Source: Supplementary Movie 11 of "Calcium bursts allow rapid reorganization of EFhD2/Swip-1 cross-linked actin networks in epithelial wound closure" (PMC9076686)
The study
The authors examine what Swip-1, a protein with calcium-binding EF-hands, does in the actin cytoskeleton, using purified proteins, Drosophila macrophages, mouse melanoma cells and wounds in the Drosophila pupal epidermis. For the wounds, a UV laser destroys one large larval epidermal cell in the abdomen of a living pupa.

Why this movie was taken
It follows the Swip-1 protein itself around a single-cell wound. The pupa is wild type, 18 h after puparium formation, and carries a Swip-1-eGFP transgene driven by da-Gal4 (intended as ubiquitous). The single grey channel is Swip-1-eGFP; brighter means more tagged protein. Tendon cells, specialised epidermal cells where muscles attach, do not express the transgene with this driver and so lack signal. There is one panel, filmed by spinning disk microscopy, one image every 20 s for 30 min; the printed clock is min:s and ablation starts at 00:00. The ablated cell is not marked in the frames. Scale bar 25 µm.

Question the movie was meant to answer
Where is Swip-1 in the epidermal cells after a single-cell wound, and does its distribution change over time, near the wound or farther away?

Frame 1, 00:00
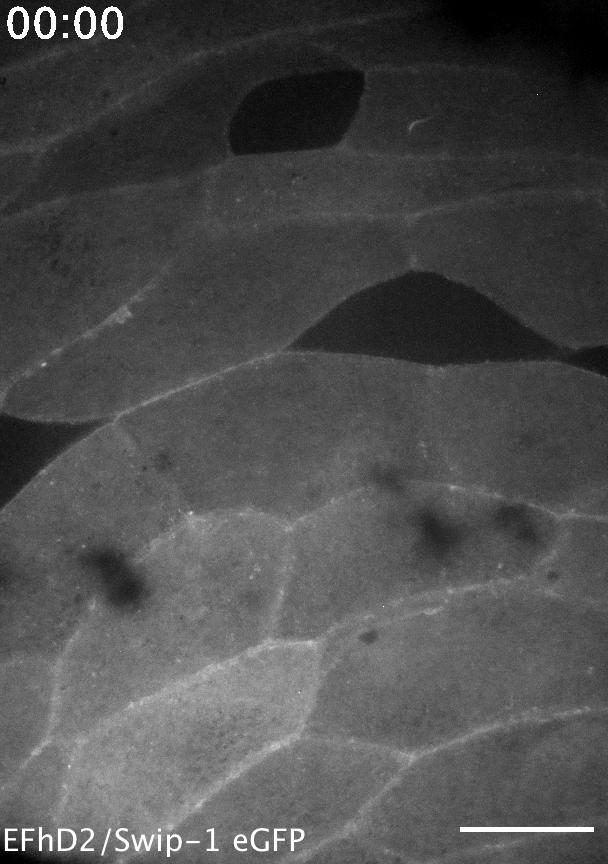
The abdominal epidermis of this pupa is a single layer of large, flat larval cells joined edge to edge, forming a barrier that has to be resealed when one cell is lost. In fly epithelia generally, wounding lets calcium flood into neighbouring cells, which then rebuild their actin into a contractile cable and lamellipodial protrusions that draw the gap closed. Swip-1 binds actin filaments and carries calcium-binding EF-hands, so it could plausibly link that calcium signal to the actin response. The experiment asks whether destroying one cell changes where Swip-1 sits, nearby or farther off.

At the start of ablation the sheet still looks intact, with no recognisable wound or gathering of Swip-1 around one site. Swip-1-eGFP fills the cytoplasm diffusely and is moderately enriched along cell-cell contacts, probably with the cortical actin there, though closely apposed or overlapping cell edges could add to that brightness. Scattered small puncta are also present. Cells differ in overall level, most likely because transgene expression varies. The sharply bounded, signal-free cells fit tendon cells, where the driver is silent, rather than holes. This mostly cytoplasmic distribution, with modest enrichment at contacts, is the baseline for judging any later redistribution.

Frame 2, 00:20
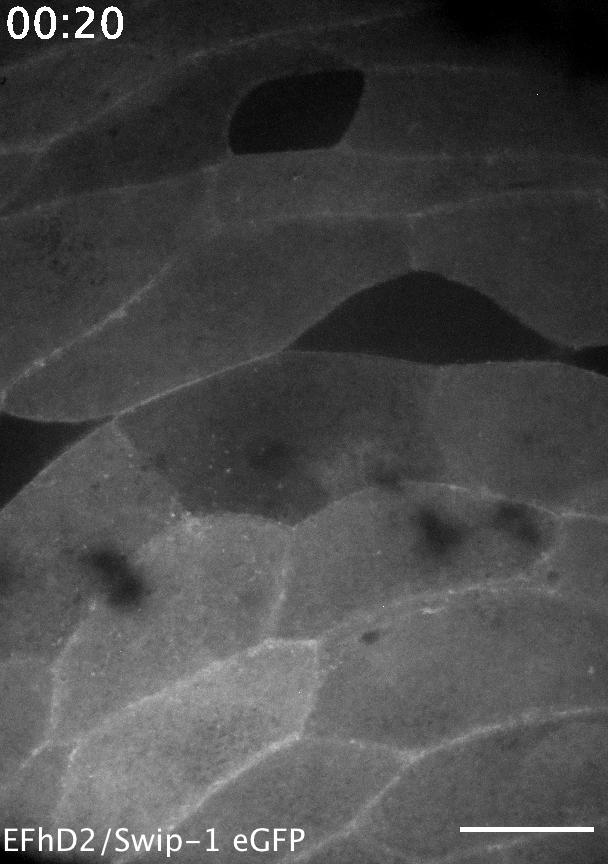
The laser has very probably ruptured the large cell lying against the central tendon cell: within 20 s it loses much of its diffuse Swip-1-eGFP, while its neighbours keep theirs. The dimming spreads through most of the cell and largely stops at its borders, as expected if soluble Swip-1 leaks out through torn membrane; UV bleaching could contribute. The cell stays brighter than the tendon cells, and small puncta remain, so some protein is probably retained, perhaps bound to actin or membranes. A darker patch inside may mark the laser hit.

The bright line along the dying cell's contacts with the neighbours opposite the tendon cell weakens to little more than a step in brightness, suggesting that part of that enrichment came from its own cortex or overlapping edge. The surrounding cells have barely moved, and they show no clear Swip-1 gathering at the wound margin; the puncta at one corner were already there. Closure has not visibly begun.

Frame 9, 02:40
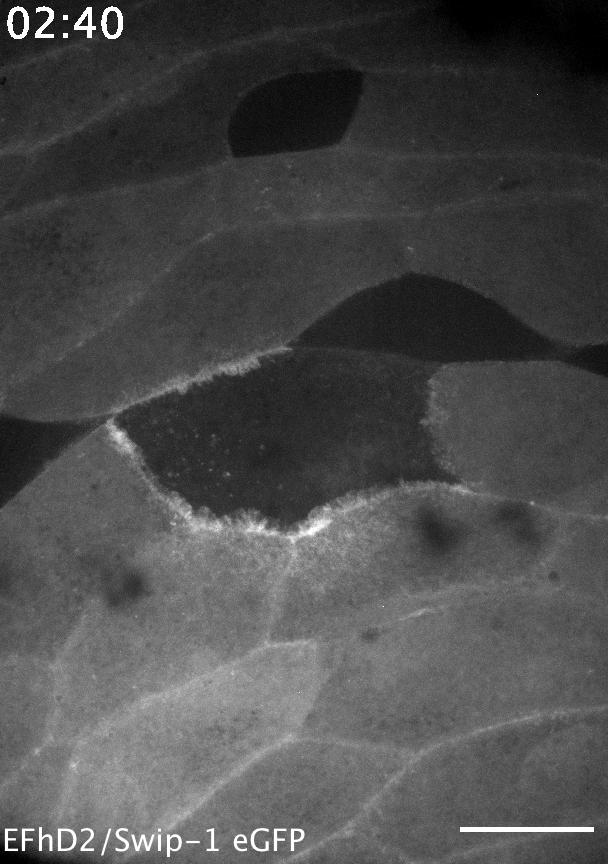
After a lag of over a minute, the surviving neighbours mount a polarised response, concentrating Swip-1 at the edges facing the dead cell. Little has gathered at 01:20; by 02:00 the margin is bright in places, and by 02:40 ragged, ruffle-like fringes project a short way into the wound. They probably represent actin-rich lamellipodia, with Swip-1 recruited from cytoplasm to newly assembled filaments; calcium entry is a plausible trigger, but neither calcium nor actin is labelled. The response is uneven, with the right-hand neighbour weaker and later. The tendon-cell border shows no fringe, but that cell lacks the reporter.

Behind one leading edge, the neighbour opposite the tendon cell also develops a granular Swip-1 texture, perhaps cortical actin remodelling. Several contacts farther away fade, which might reflect redistribution, though a focus shift could contribute. The dead cell keeps dimming, consistent with continued leakage, while its puncta persist. The wound has barely narrowed, so recruitment precedes substantial closure.

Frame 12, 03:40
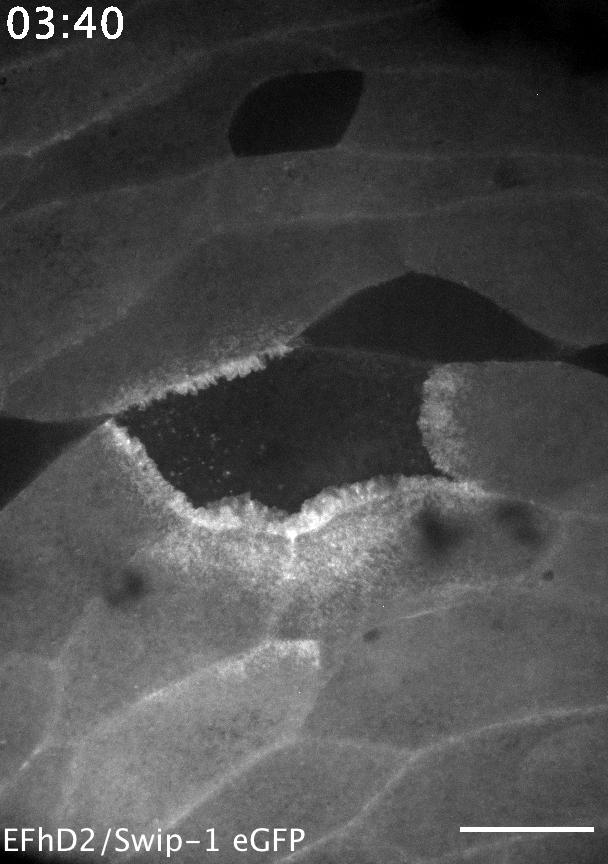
The neighbours now build the narrow fringe into broad, scalloped lamellipodia-like sheets rich in Swip-1, roughly doubling its width to about 5 µm in places. The right-hand neighbour catches up: its weak margin becomes a wide band, mostly by recruitment behind the edge, with only slight advance. The gap is still mostly open.

The response also appears away from the wound. The granular Swip-1 zone brightens and extends some 15 µm into the two neighbours opposite the tendon cell, and the wound end of their shared contact brightens. A third neighbour, along the wound's pointed end, shows a weaker zone. By 03:40 a bright band lines the wound-facing edge of a second-row cell that does not touch the wound, while the first-row zone beside it still ends several µm short of that border. So losing contact with the dead cell is not required, and the second-row cell does not wait for the zone to arrive; a faster signal probably passes between cells. Calcium is a candidate: in a companion recording of this tissue, its wave spreads at about 2 µm per second. The granular zone would then report slower actin remodelling, starting after its own lag in each cell. The opposite neighbour shows only a faint granular patch beside the tendon cell.

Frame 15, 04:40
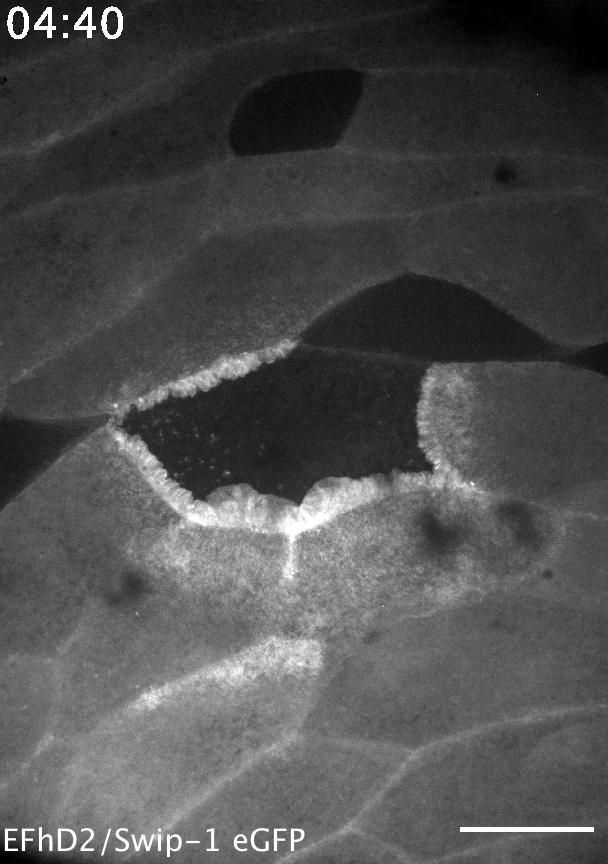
The neighbours' Swip-1 response now separates into protrusions at the wound edge and a zone travelling away from it. On either side of the contact shared by the two neighbours opposite the tendon cell, broad, smooth-fronted lobes, probably lamellipodia, advance about 2 µm. The contact's end lags as a notch, perhaps held by the junction, and its bright stub persists. Most of the gap is still open.

Just behind these lobes the granular zone dims while its outer limit moves deeper into both cells. The right-hand neighbour shows this too: its broad band resolves into a bright fringe and a granular band farther inside. This suggests a wave of transient cortical assembly followed by disassembly, moving a few µm per minute, rather than Swip-1 simply draining toward the edge; cortical flow is another possibility.

In the second-row cell, the Swip-1 band widens inward and lengthens along its wound-facing border, so its response is still growing despite having no free edge.

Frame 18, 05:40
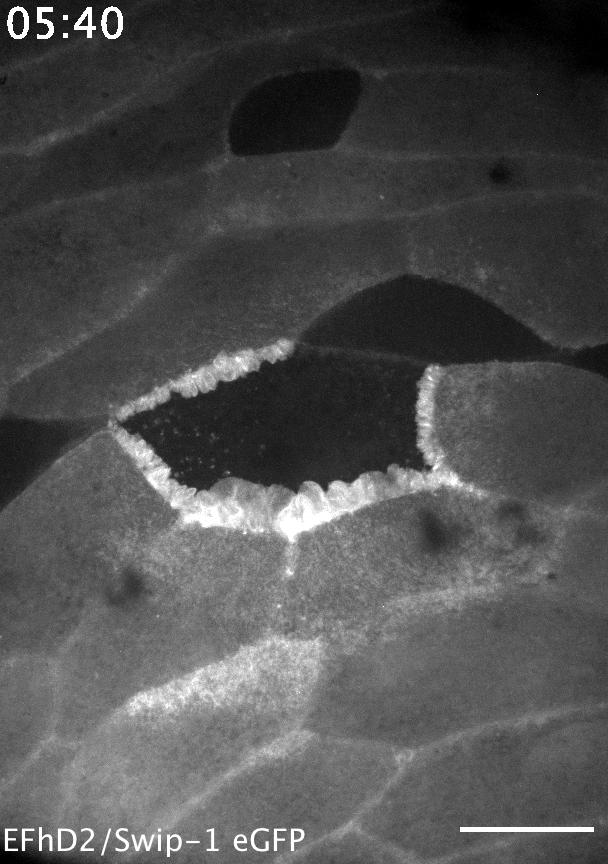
The Swip-1 response reaches more distant cells as it subsides in the first row, strengthening the case for a travelling, transient cortical change. Behind the protrusions opposite the tendon cell, the granular zone dims further, and the right-hand neighbour's inner band fades as it moves deeper. In the second-row cell, the band roughly doubles in depth to about 10 µm, while another cell contact to its right gains a broad, granular Swip-1 band, probably in the second-row cell beyond it. This second cell starts well over a minute after the first, although both adjoin the first row. Each band begins at a wound-facing border and moves away from it, so the pattern could be separate cells answering a shared signal after different lags as easily as a slow relay from cell to cell; this movie cannot identify the signal.

At the wound edge, Swip-1 instead persists and intensifies, especially at the protrusion bases near the shared contact. The smooth lobes fold into narrower scallops, probably as lamellipodia ruffle, and partly fill the junctional notch. Their bases barely shift, so the neighbours are reorganising protrusions more than pulling their cell bodies forward; denser actin or overlapping folds could explain the added brightness.

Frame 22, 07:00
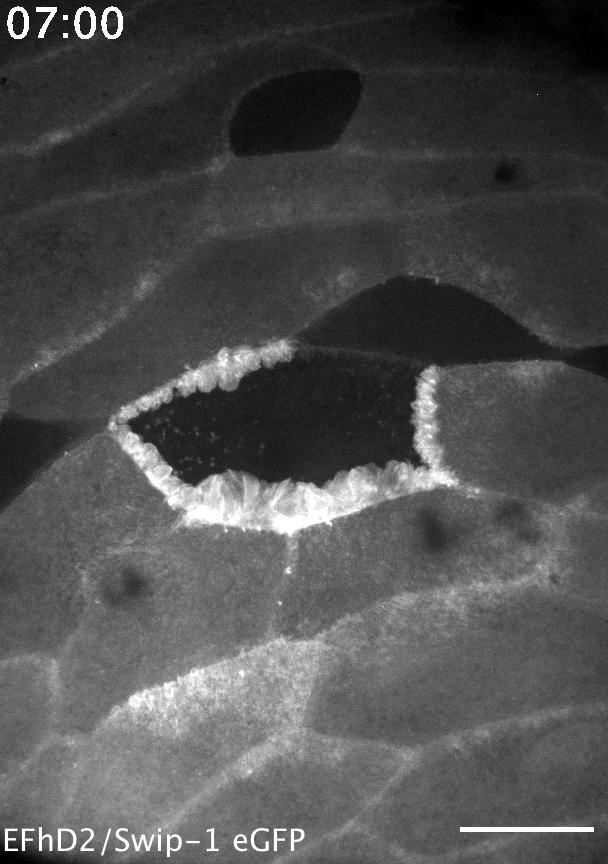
The first-row cells now keep most of their concentrated Swip-1 at the wound edge, while the transient response continues outward, further separating the two behaviours. The lobes either side of the shared contact merge visually into a nearly continuous fringe over the former notch. Bright ridges sweep through it, probably folds or actin bundles in ruffling lamellipodia. The opposite and right-hand neighbours' fringes widen slightly. The fringe bases hardly move, yet the uncovered area has dropped by about a fifth since 03:40, from roughly 1,000 to 790 µm². Protrusion is thus covering the gap before the cell bodies visibly advance.

In the second-row cell, the compact band dims and its granular signal spreads deeper, repeating the rise and fall seen in the first row. To its right, the granular band now lies sharply against the far side of the contact, strengthening its assignment to the next second-row cell. Faint bands also line the wound-facing borders of third-row cells and of the cell behind the opposite neighbour. The right-hand neighbour's signal reaches its outer border, and faint patches appear in cells beyond the central tendon cell. The response therefore spreads in several directions and through about three rows, though unevenly; passage through the unlabelled tendon cell cannot be tested here.

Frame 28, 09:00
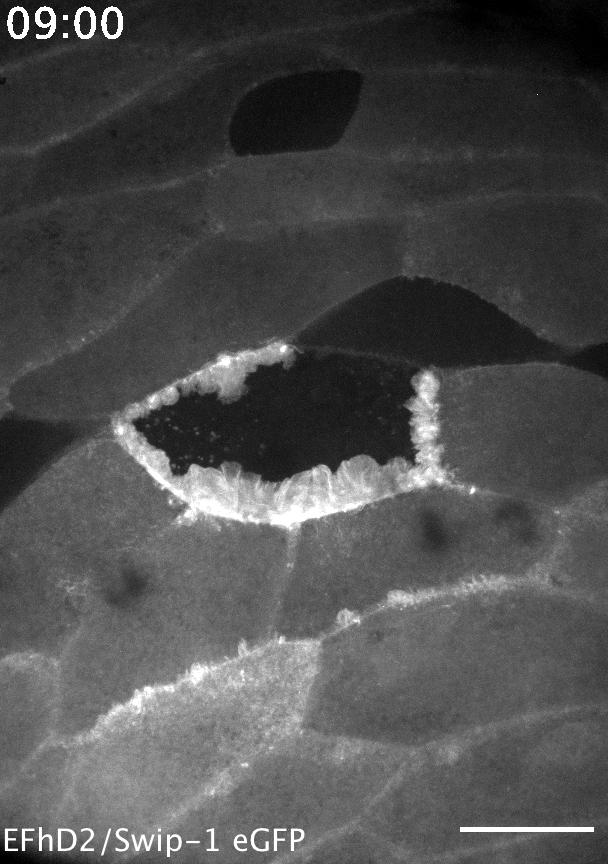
Cells that do not touch the wound now seem to form protrusions of their own, aimed toward it. As the granular Swip-1 in the second-row cell to the right dims, a narrow scalloped fringe sharpens along its contact with the first row. From about 08:00 a separate small ruffle grows on the wound side of that contact, and little tufts appear along the neighbouring second-row cell's border. These are probably lamellipodia sliding over or under the cells in front, like the cryptic lamellipodia known in other epithelia, though the single label cannot exclude ruffling by the first-row cells' rear edges. The broad response is thus followed by local, polarised protrusion.

At the wound, the opposite neighbour pushes out one lobe by about 2 µm, while the large lobes facing it keep reshaping. Their base smooths into a bright arc and shifts inward by roughly 1 µm, perhaps the start of contractile tension, though myosin is unlabelled. The faint patches beyond the tendon cell largely fade.

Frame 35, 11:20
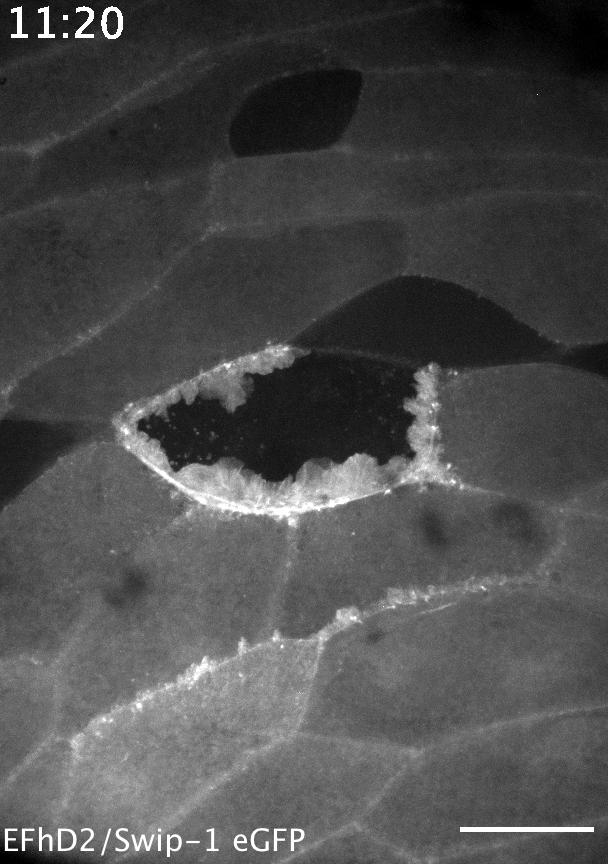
The neighbours opposite the tendon cell now seem to shift from mainly ruffling toward pulling. Swip-1 at the base of their lobes condenses into thin, continuous strands, partly doubled, that run on into the third neighbour along the pointed end and cross the ends of the contacts between these cells. The strands move inward by roughly 1.5 µm, while the lobe tips barely advance. The fringe therefore narrows from behind and dims somewhat. This fits assembly of a contractile actomyosin cable linked across the junctions, with Swip-1 on its filaments, and strengthens the earlier hint of tension; neither actin nor myosin is labelled, however. In this wound model, Lifeact recordings show lamellipodia shrinking as contractile actin bundles increase and pull cells forward (PMC11519390). The right-hand neighbour's fringe breaks into bright spots along its base without clear advance, so closure remains uneven.

Farther out, the second-row response subsides: granular Swip-1 fades, and the wound-facing fringes shrink to tufts, although one ruffle persists. Several distant contacts look sharper again, suggesting that Swip-1 is returning to its resting pattern there, though a focus change could contribute.

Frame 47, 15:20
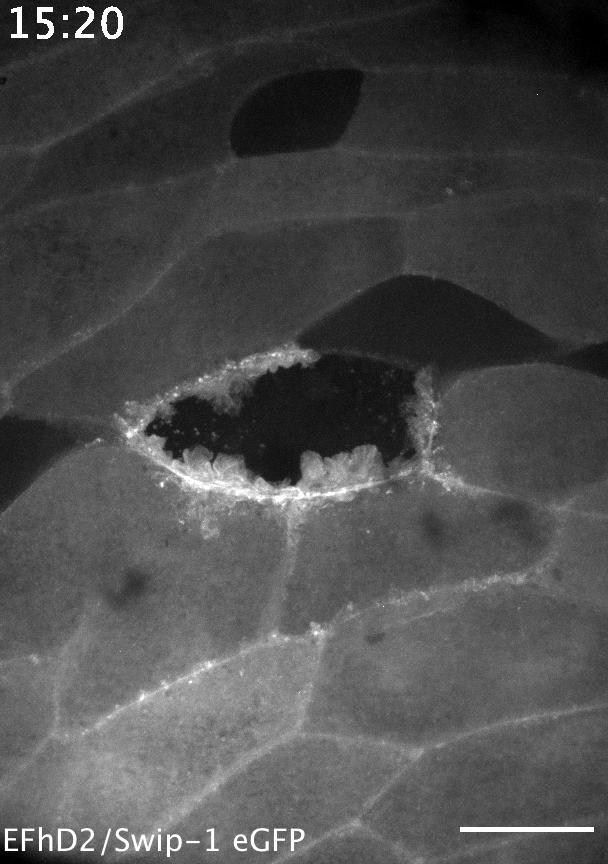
The neighbours opposite the tendon cell are now pulling more than protruding. Their Swip-1-rich strands tighten into one dense, smooth line that spans the contacts between the cells on this side and moves inward by another 2–3 µm near the shared contact, though less to its right, while the wound's pointed corner also draws in. This strengthens the case for a contractile cable linked between cells. The open gap hardly shrinks, because the lobes ahead of the line shorten and the notch at the shared contact reopens. Lamellipodia therefore appear to be turning over rather than steadily crawling forward.

From about 13:20, ragged Swip-1 patches build up behind the line, mainly in the left of these two cells where it meets the third neighbour at the pointed end, and the shared contact's wound end broadens and brightens. Unlike the earlier travelling zone, they stay close to the margin, perhaps as cortex and membrane fold under tension or new actin assembles. A faint Swip-1 ring also appears a few µm behind them from about 14:20, its nature unclear. The right-hand fringe thins into strands, and the opposite neighbour's lobe folds back.

The second-row ruffles flatten into thin, punctate contacts, so the distant response is largely ending while the wound edge stays active.

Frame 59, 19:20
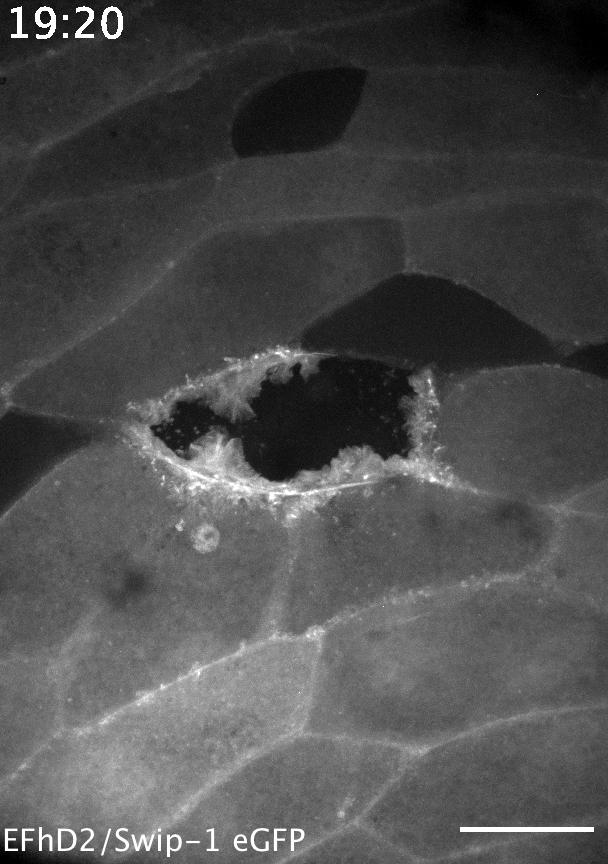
Closure now relies more on local protrusion, because the contractile-looking line slows: it moves inward only about 1 µm in four minutes, versus 2–3 µm before. The opposite neighbour fans out a lamellipodia-like lobe while the left-hand lobe facing it gathers into a taller, ridged protrusion. Each advances about 3 µm, leaving roughly 4 µm between them, so they begin to pinch off the wound's pointed end. The right-hand lobe instead splits and sinks into a low fringe, so most of the remaining gap stays open.

The left part of the line frays into strands within a widening ragged zone; to the right it remains a thin strand, and a similar one appears along the opposite neighbour. The cable is probably being remodelled rather than tightening uniformly.

Behind the wound in the left cell, the faint Swip-1 ring brightens and grows to about 5 µm across while drifting about 2 µm away from the wound, opposite to the margin's movement. It could be a circular ruffle or macropinosome, but independent drift would also fit a blood cell moving beneath the epidermis. Distant contacts stay largely quiet.

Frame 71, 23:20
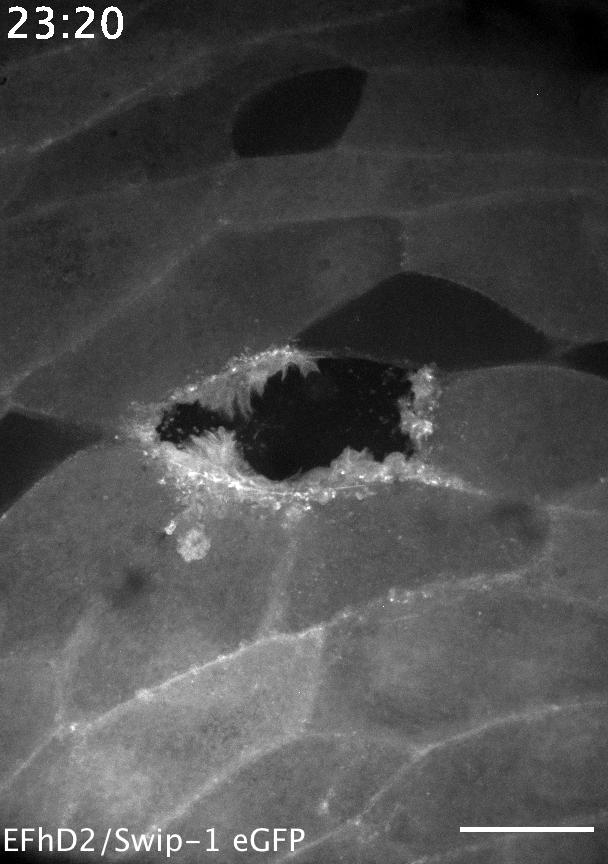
The contractile-looking line now loses its continuity, and closure nearly stalls. Opposite the tendon cell, Swip-1 stays in a line until about 22:00, then breaks into spots and faint strands within a wider granular margin that barely moves inward. The cable is probably being disassembled or rebuilt, perhaps as tension falls, though dimming alone cannot report force and a slight focus shift could contribute.

Protrusions keep turning over without net gain. The left-hand lobe opens into a ridged fan, while the opposite neighbour's lobe breaks into fingers and stops advancing, so the pointed end is not yet pinched off. Rounded scallops rework the right-hand lobe's fringe, and the right-hand neighbour gathers Swip-1 into clumps.

In the left cell, the ring fills into a lobed disc and drifts about 2 µm, together with a nearby spot, away from the wound. This persistence weakens the macropinosome idea and makes a blood cell somewhat likelier. Distant contacts keep only scattered puncta, so sustained Swip-1 enrichment remains local to the wound.

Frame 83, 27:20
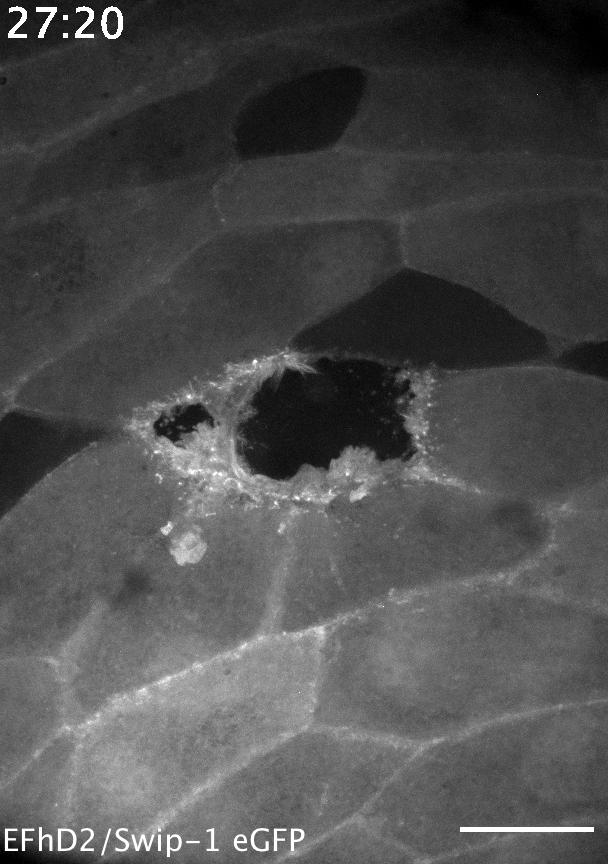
The opposite neighbour and the left-hand cell facing it now join their protrusions, splitting the gap in two. Their Swip-1-rich fingers touch by about 24:00 and broaden into a bridge by 25:20, isolating a pocket at the pointed end, apparently still bordered in part by the third neighbour there, that shrinks to roughly 10 µm long. Protrusion thus brings opposing edges together where the gap is narrowest, though Swip-1 alone cannot show whether the membranes have formed junctions or merely overlap.

From 25:20, curved Swip-1 strands align along the bridge's side facing the larger gap, running from the left-hand cell toward the opposite neighbour. They probably represent actin bundles under tension, perhaps a cable rerouted across the new contact, which would keep the bridge's edge smooth and concave.

The larger gap hardly narrows. The right-hand lobe pushes out a rounded, lamellipodium-like scallop, while the right-hand neighbour's clumps disperse into a dimmer fringe. Farther away, puncta thin out and contacts sharpen, consistent with continued return toward the resting pattern.

